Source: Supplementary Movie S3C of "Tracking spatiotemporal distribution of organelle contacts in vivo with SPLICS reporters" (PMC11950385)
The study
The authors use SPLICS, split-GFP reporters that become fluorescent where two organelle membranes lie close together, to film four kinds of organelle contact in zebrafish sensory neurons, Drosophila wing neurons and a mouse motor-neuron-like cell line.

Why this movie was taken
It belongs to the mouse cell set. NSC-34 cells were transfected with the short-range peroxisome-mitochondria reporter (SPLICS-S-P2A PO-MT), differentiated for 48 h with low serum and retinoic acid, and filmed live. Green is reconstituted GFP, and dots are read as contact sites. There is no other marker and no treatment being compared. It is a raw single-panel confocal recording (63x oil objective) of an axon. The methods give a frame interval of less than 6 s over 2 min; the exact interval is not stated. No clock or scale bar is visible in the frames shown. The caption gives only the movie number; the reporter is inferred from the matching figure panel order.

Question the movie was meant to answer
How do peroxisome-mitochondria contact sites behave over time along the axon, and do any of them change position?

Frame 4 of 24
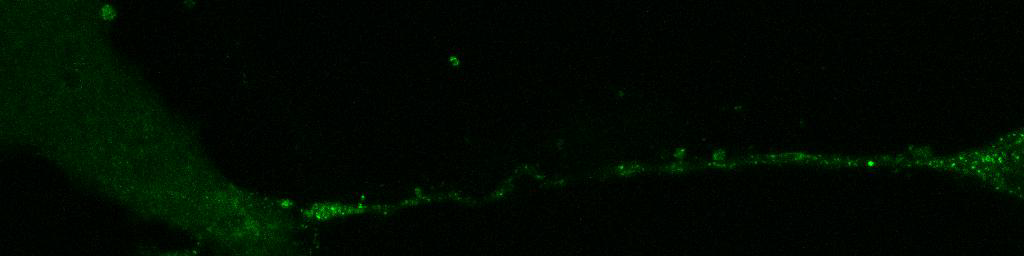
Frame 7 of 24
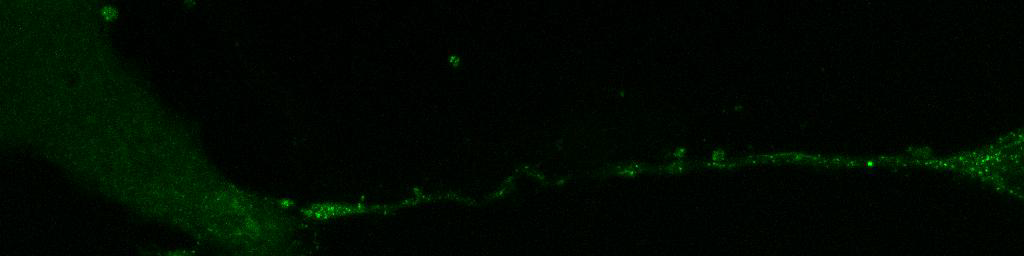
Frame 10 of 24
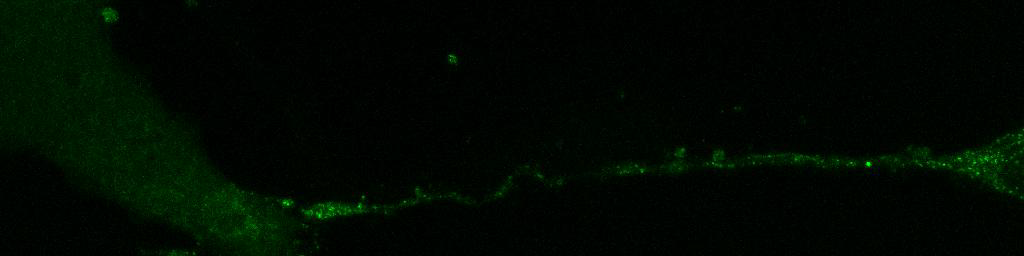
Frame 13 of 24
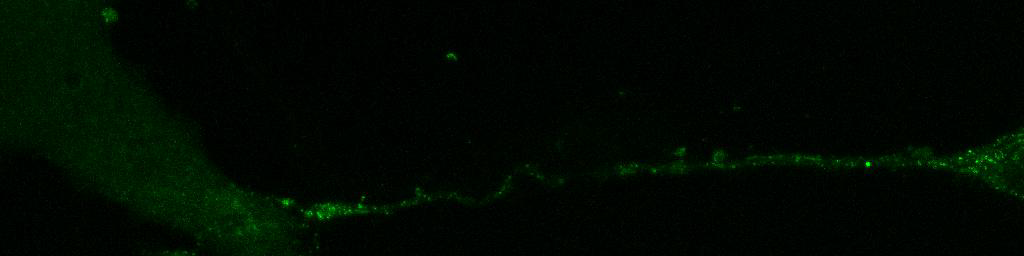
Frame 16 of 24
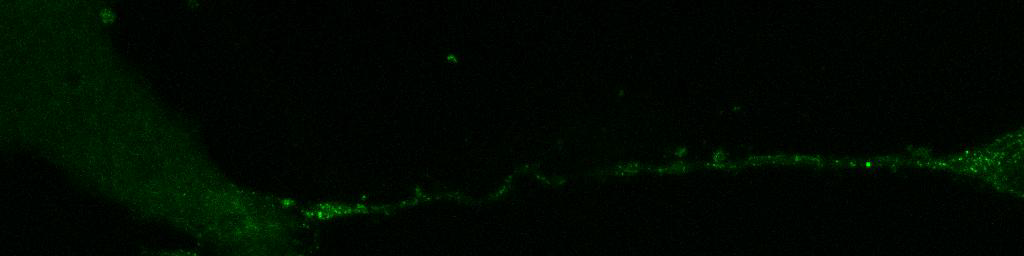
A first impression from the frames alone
One contact reverses, runs past a stationary neighbour and parks as an intact punctum. From the earlier frame-by-frame notes: it moved toward the large cell until frame 5, turned, and covered about eleven of its own widths toward the flare by frame 16 before stopping. At contact-sheet scale here the surrounding neurite keeps its shape. Known: mitochondria and peroxisomes can move on microtubules in neurites, and split GFP hardly separates once joined. Inference: the pair may move as one cargo, perhaps with the peroxisome riding on a motor-driven mitochondrion or the reverse. The open question is whether this hitchhiking is natural or produced by the reporter locking the two together.

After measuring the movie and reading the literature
A peroxisome-mitochondria contact dot reverses direction and travels
In one mouse motor-neuron-like cell, one glowing dot taken to mark a peroxisome touching a mitochondrion moved a short way, turned around within one frame, travelled about 7 micrometres past a still neighbour and then nearly stopped, as ordinary two-way organelle transport would look.

What cannot be tested comes first: there is no organelle marker, drug or reversible reporter, so the cause of the movement, and even whether the dot carries both organelles, stays open. What follows rests on one dot in one cell.

The dot is real and fitted in 24 of 24 frames. It drifts toward the large cell for five frames, turns, passes a stationary dot at a lateral distance of six to seven pixels, and runs into the sparse stretch on the flare side until frame 16. The rightward run is 44.8 pixels, about 7.2 um by the scale bar of Fig. 6C. At an assumed 5 s per frame it averages 0.13 um/s, below the authors' mean of 0.30 but inside their scatter. Neighbouring landmarks do not follow it, so this is not drift.

The weak point is the turn, where the dot jumps 11.2 pixels and changes edge of the swelling. The old site goes dark as the new one lights up with equal fitted brightness, and among other neurite dots such a swap occurred in 0 of 134 transitions. One object is much the likelier reading. Two details go against the first reader: after frame 16 it creeps back about 0.7 um rather than parking, and it dims to 0.55, slightly more than four still dots (0.61-0.83), so 'intact' is loose.

Biologically this looks like ordinary bidirectional organelle transport. In hippocampal neurites peroxisomes make saltatory moves of several micrometres, go back and forth and arrest. In the same study most lie beside mitochondria, and some slide along static mitochondria. That is a rival the first reader did not consider: a contact can travel without its mitochondrion. Co-transport as one cargo is therefore possible but not shown. Reporter locking is a published concern and untestable here.

The exact track repeats in 0 of 5 other movies. Directed or reversing dots appear by eye in 4 of 5, including the fish and fly movies with the same reporter, so motion is not special to this dot or this contact type. The paper shows this cell but follows a different dot, gives only stills in Fig. 5C, arrows a reversing PO-MT trace in the fly, and states that both directions occur in motoneuron cells. The observation is real, its kind is already reported, and the proposed mechanism remains open. A live mitochondrial marker would separate co-transport from sliding.

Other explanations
1. Peroxisome 'surfing' along a long static mitochondrion, so that the contact moves but the mitochondrion does not (about 30% within the transport reading). For: filmed in hippocampal neurites; the turn follows the edge of the swelling. Against: a 7 um run into a sparse stretch needs a long mitochondrion there, and surfing peroxisomes stayed within the mitochondrion's outline. Untested: no mitochondrial channel.
2. Exchange between two puncta at frame 5-6 (about 5%). For: 11 px step and change of edge. Against: equal brightness lost and gained in one frame, no bright candidate beforehand, 0 of 134 comparable events among other dots. It would remove only the reversal; the run in frames 6-16 stands.
3. Not a contact: off-target or overexpressed GFP on one organelle, or autofluorescence (about 20%). Against: supplement legend says SPLICS dots colocalize with MitoTracker in NSC-34 axons, stills only. Not testable here.
4. The reporter locks the organelles and creates the co-movement: split GFP hardly dissociates and induces artificial contacts when overexpressed. Not testable here.
5. Drift, neurite flow or noise (under 2%): excluded by static landmarks.

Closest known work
PMC6307868 (opened, passages; nearest outside the source): peroxisomes in hippocampal neurites rest, make restricted saltatory moves of several um, arrest again; most mobile ones go back and forth; 84.6% lie next to mitochondria; some 'surf' along static mitochondria. Same: scale, reversal, arrest and pairing, without a split-GFP tether. Differs: organelle markers, other neurons. What is left as new: a single reversing PO-MT reporter dot in an NSC-34 neurite.
PMC11950385 (source, opened): moving PO-MT contacts, speeds and bidirectionality; does not single out this dot.
PMC5888202 (opened, passages): MIRO1 raises microtubule-dependent peroxisome motility; hitch-hiking suggested, not shown, in mammalian cells.
PMC7714769 (opened, passages): split GFP hardly dissociates and makes artificial contacts when overexpressed.
PMC7699637 (opened, passages): introduces PO-MT SPLICS; for ER-mitochondria contacts says it is unknown which organelle's movement carries the contact.
PMC9882315 (abstract opening only): peroxisome hitchhiking on early endosomes in a fungus.

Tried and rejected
Automatic counts of reversing tracks in six movies (8, 3, 1, 1, 6, 0) were dropped: with up to 100 dots per frame most looked like wrong links in dense regions; they do not show the main movie to be special. A first exchange test (4 of 82 bright dots without predecessor, 3 of them this mover) was replaced by a direct one. Sample drift and duplicated frames were rejected. The first crops cut off the neurite. Supplementary Fig. 4's image could not be opened.

